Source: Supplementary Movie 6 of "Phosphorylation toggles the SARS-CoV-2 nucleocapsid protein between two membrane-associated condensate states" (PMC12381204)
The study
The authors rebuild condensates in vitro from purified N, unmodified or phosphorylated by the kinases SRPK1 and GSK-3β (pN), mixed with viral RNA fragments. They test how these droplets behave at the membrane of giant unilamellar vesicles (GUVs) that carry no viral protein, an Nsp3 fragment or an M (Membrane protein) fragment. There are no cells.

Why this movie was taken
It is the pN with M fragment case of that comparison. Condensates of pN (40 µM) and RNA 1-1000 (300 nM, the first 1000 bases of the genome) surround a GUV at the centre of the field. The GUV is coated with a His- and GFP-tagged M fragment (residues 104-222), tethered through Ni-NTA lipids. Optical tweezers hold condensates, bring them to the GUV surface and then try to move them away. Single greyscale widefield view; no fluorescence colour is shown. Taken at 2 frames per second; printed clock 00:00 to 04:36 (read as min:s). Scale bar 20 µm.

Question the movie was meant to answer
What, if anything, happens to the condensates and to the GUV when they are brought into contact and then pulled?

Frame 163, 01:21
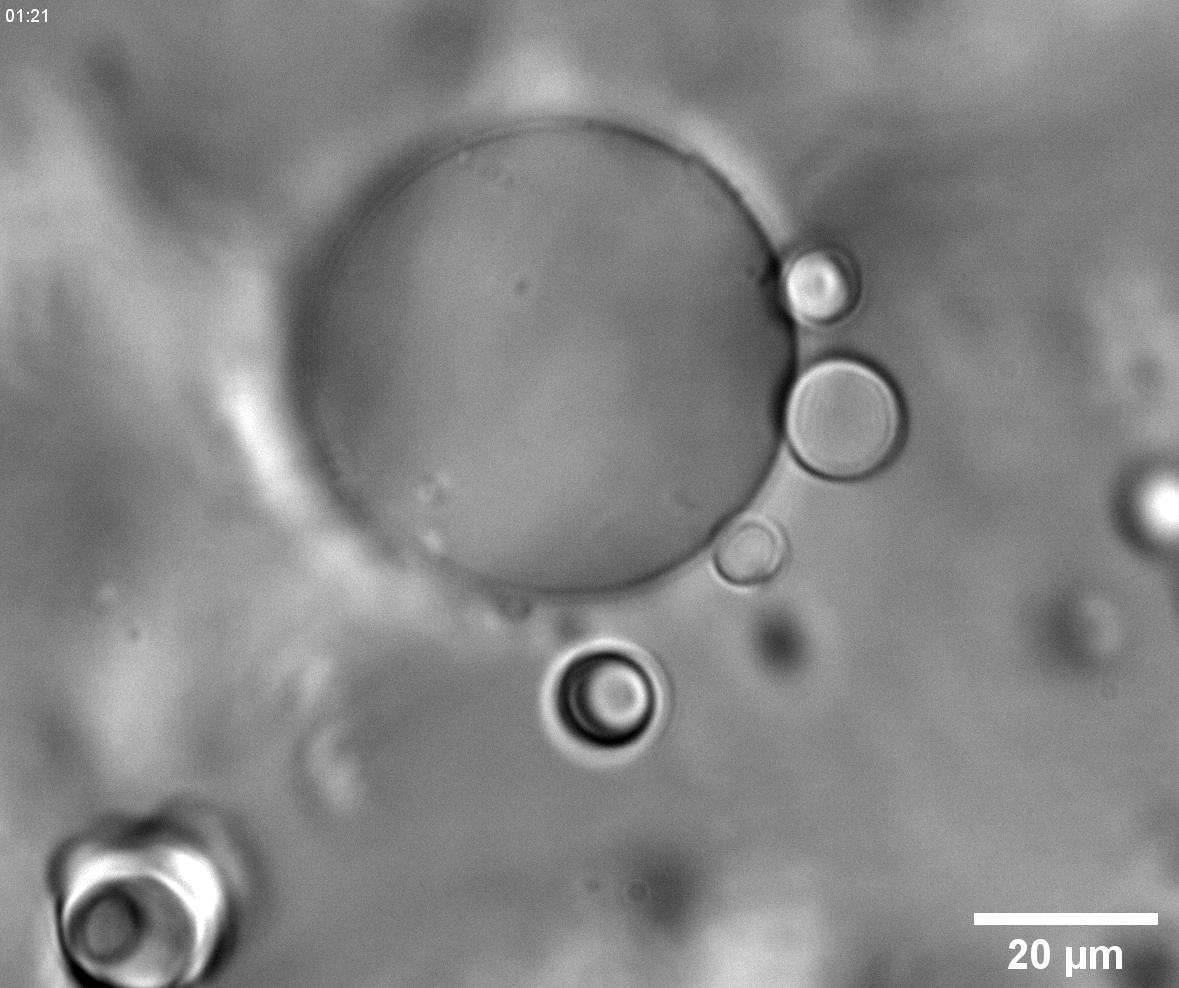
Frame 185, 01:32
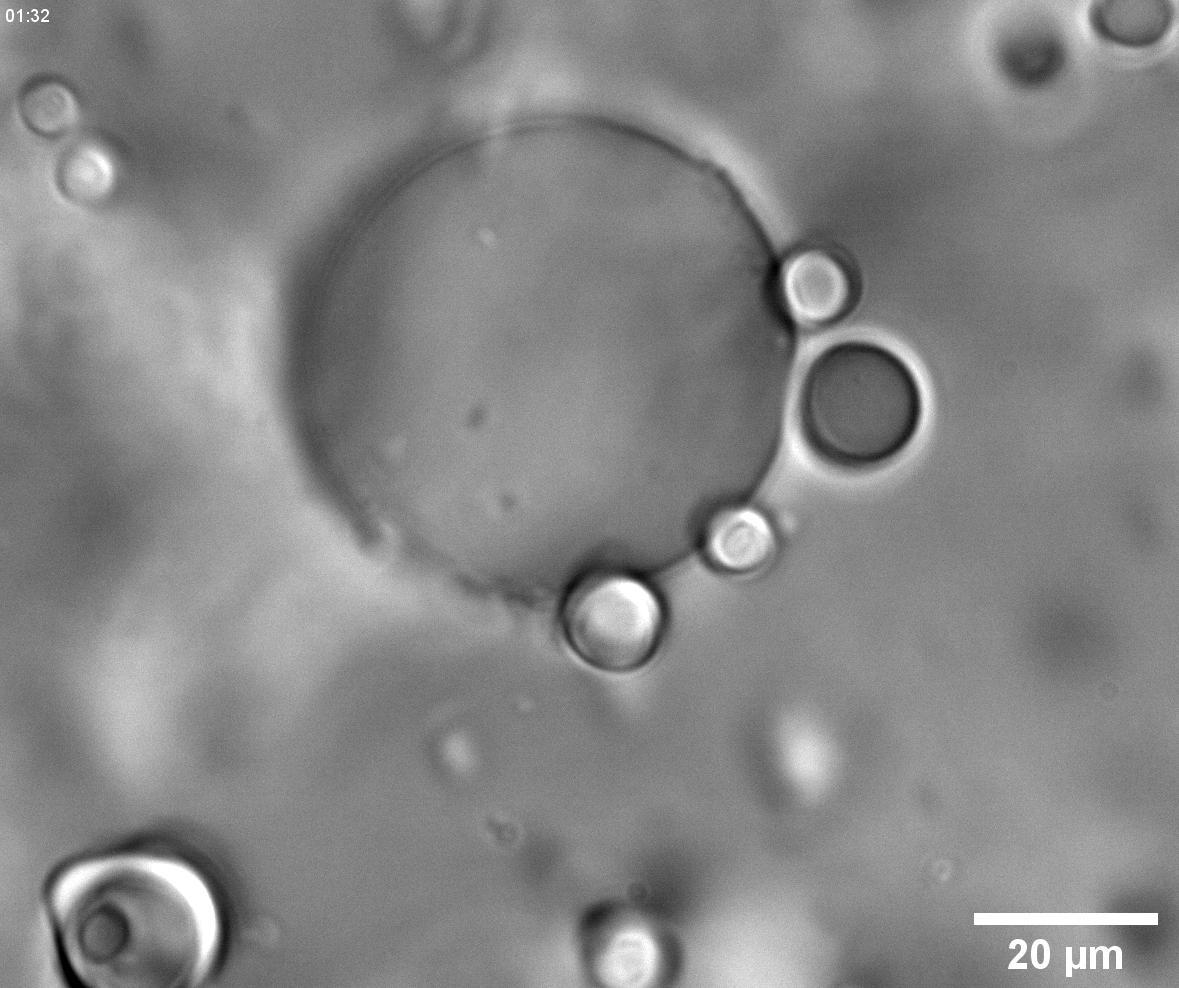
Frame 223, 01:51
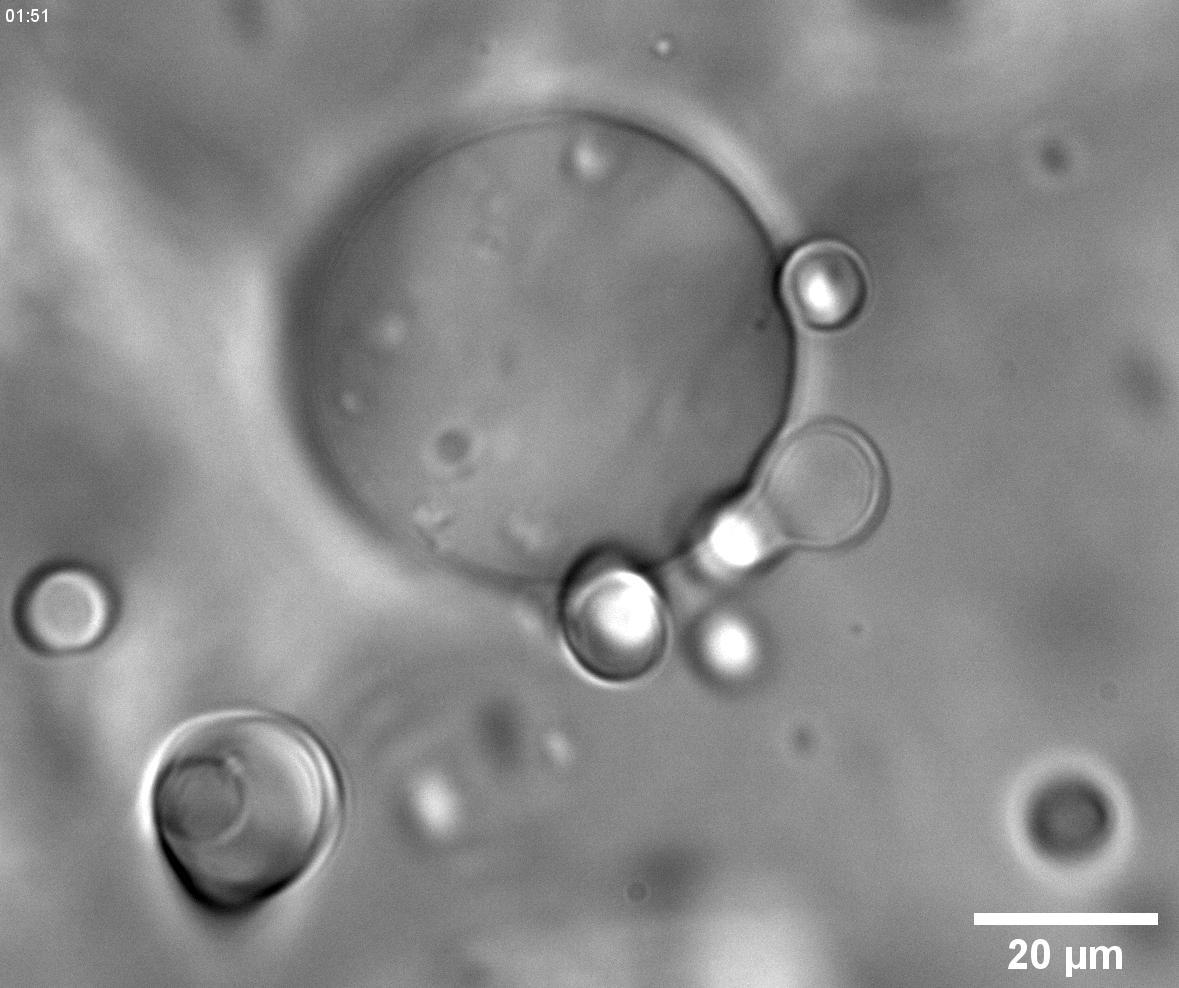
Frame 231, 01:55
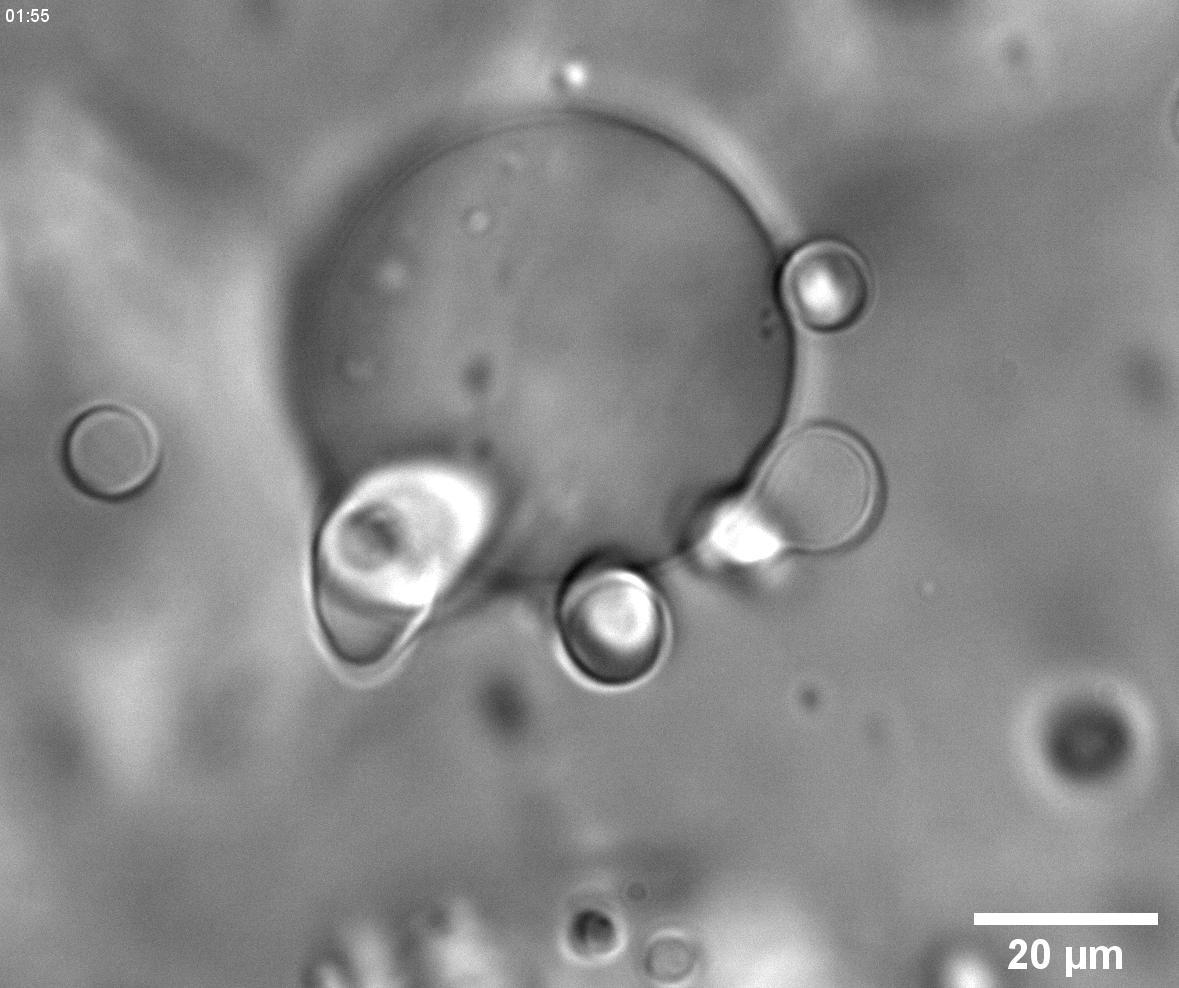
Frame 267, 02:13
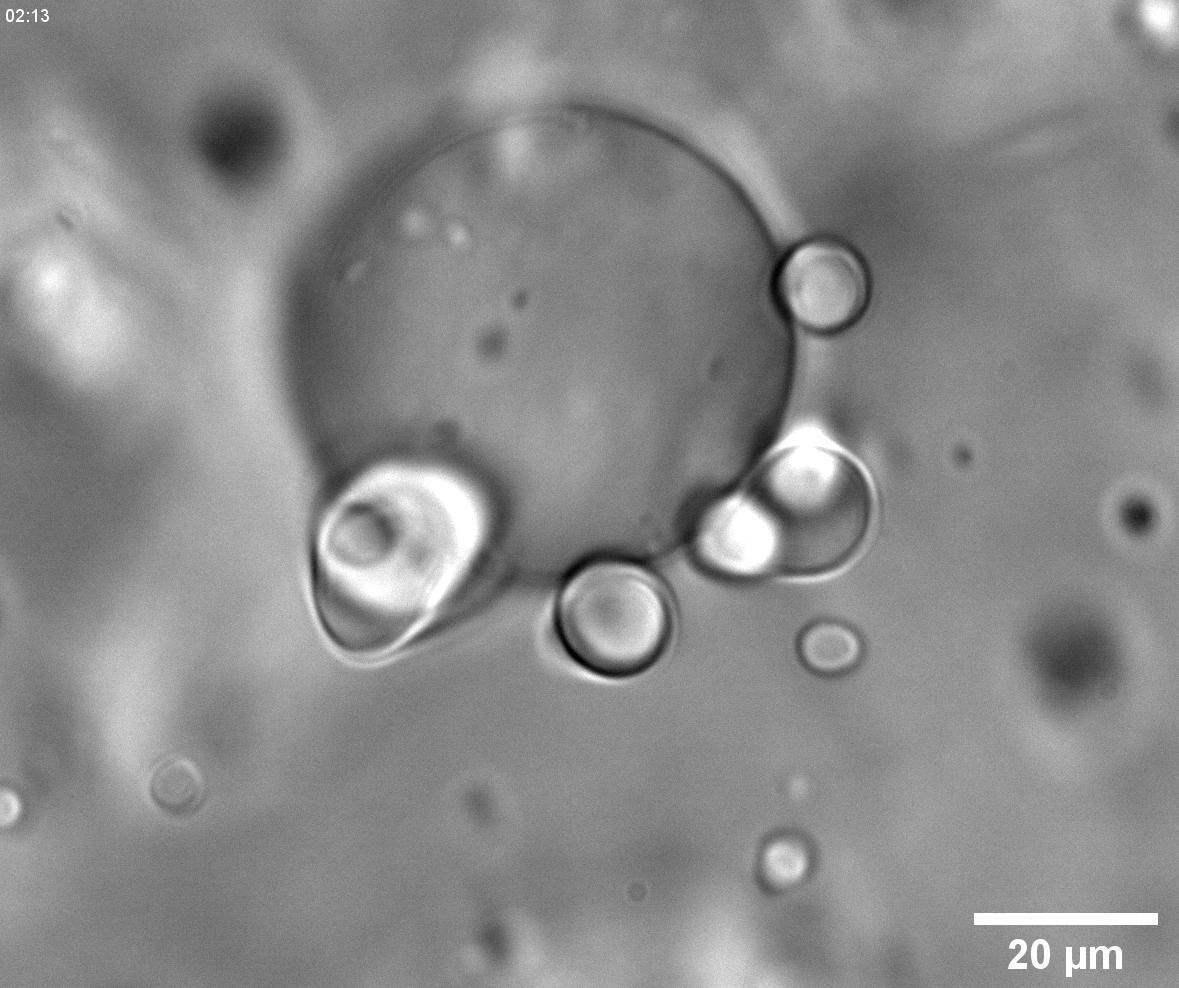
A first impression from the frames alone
Small ring-like bodies stay with the M-coated GUV and gather at one pole, although every large condensate comes off. Seen: the lower left rim looks beaded from about 01:21 to 01:42. Small rings and specks then lie over the vesicle, and a cluster sits at the upper pole from about 02:29 to 03:46 while free droplets drift past in roughly that direction. Inference: these bodies are attached to a fluid membrane and swept to its downstream pole. If they are small pN-RNA droplets, weak M binding may hold small bodies that a trap or drag would remove at larger size, which would qualify the 'no adhesion' reading. They could instead be lipid debris, small vesicles, or particles inside the lumen.

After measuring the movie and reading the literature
Small bodies creep over a vesicle and gather
In one movie of one M-coated vesicle, from which the large droplets come off, small bodies (up to about 20 blobs counted at one end at once) creep across it several times slower than the surrounding fluid and gather at that end, but what they are made of and whether the viral M protein holds them were not tested.

What was not tested comes first. Nothing in the movie is labelled, no small body was pulled, depth was not calibrated, and my attempt to track slow bodies in the no-fragment control failed. So composition, true attachment and a role for M are open. Everything below is one vesicle in one movie.

The observation itself holds. After a short running median to suppress fast free droplets, detections shift from the lower part and middle of the vesicle (10 and 6 at frame 170) to the upper cap, which holds 3 at frame 230, 20 at 310 and 15 at 430. Lower and middle counts are inflated by edges of large condensates. The pattern is not perfectly tidy: the middle rises again at the end, and the cap drops to 7 by frame 490, so some bodies leave, merge or lose focus.

One body was followed to the pole, with a possible swap early on. It moved at about 0.3 µm/s; bulk droplets in the nearest window moved upward at about 2 µm/s, roughly six times faster, by a noisy estimate. The kymograph shows both slopes. A different, low-threshold tracking failed to separate the two populations.

Membrane attachment is the best reading but inferred. The tracked body changes focus over the face as on a curved surface, and one body appears slightly outside the rim. Lumen bodies carried by circulation, or free bodies slowed in the wake, remain possible.

Identity is undecided between pN-RNA droplets and lipid debris or small vesicles. Contrast overlaps with bulk blobs and two bodies may merge at the pole. Against, some specks sit on the rim before any contact, and the other movies show specks on or in vesicles. Beading beside the lowest condensate as it is pulled off suggests residue, by timing only.

None of the 5 other movies showed the same migration by eye, but none was counted, and the no-fragment movie had slower flow. The source paper says pN condensates do not interact with M-coated GUVs and shows a large one leaving in Fig. 2d; in the parts I read it does not mention the small bodies. Supplementary figure images were not viewed. The nearest other paper opened, PMC7820290, studies N and the same M fragment without vesicles in flow in the passages read.

What is left: a real, apparently unreported gathering of unidentified small bodies, probably driven by flow and physically ordinary. It does not overturn the 'no interaction' result. Labels for pN, RNA and lipid, and bare vesicles under the same flow, would decide it.

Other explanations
1) Identity as lipid debris or small vesicles tethered outside (about 40%). For: specks on the rim before any condensate contact and on GUVs in other movies. Against: most appear after about frame 145. 2) Bodies in the lumen carried by internal circulation (about 20%). For: Movie 5 has a large pale body inside the outline. Against: one body outside the rim, by eye only. 3) Free droplets slowed in the boundary layer or rear stagnation zone with no adhesion (about 15%). For: the cap count falls over time, and no pulling test was made. Against: bodies stay in the cap for tens of seconds. 4) Residue left when the lowest condensate was pulled off (a source, compatible with the others). For: timing and place of beading. Against: some bodies precede it. 5) Heating or other trap effects: not excluded, no control.

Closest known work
PMC12381204 (source, opened in passages): same movie; large pN condensates detach; nothing found on small bodies. PMC7820290 (opened in passages, the nearest outside paper): N + RNA condensates with the same GFP-M104-222 fragment, which forms a shell on them; in the passages read it is unmodified N in solution, with no GUV flow. Left as new: only the slow movement and gathering of unidentified bodies on one M-coated GUV. PMC11025115 (not opened): rods on GUVs, 'from surfing to full engulfment'. PMC9101053 (not opened): Janus colloids on giant vesicles, no spontaneous adhesion. PMC11187966 (not opened): light-triggered condensate engulfment by giant vesicles. Sweeping of membrane-bound objects by flow on a fluid membrane is taken from general knowledge; my searches did not return a test of it.

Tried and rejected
First full-frame tracking returned nothing, probably a time-out. A second, low-threshold tracking was swamped by noise and condensate edges; inside and outside speeds came out alike (medians 1.41 and 1.35 px/frame), so it did not separate slow from free bodies. Circle fits of the GUV were unstable; drift was taken from the upper rim (148 to about 91-94 px). Block correlation over the face was inconsistent, downward in frames 20-140. Tracking in Movie 2 jumped between objects. A radial profile did not tell droplet from vesicle or give a body diameter.

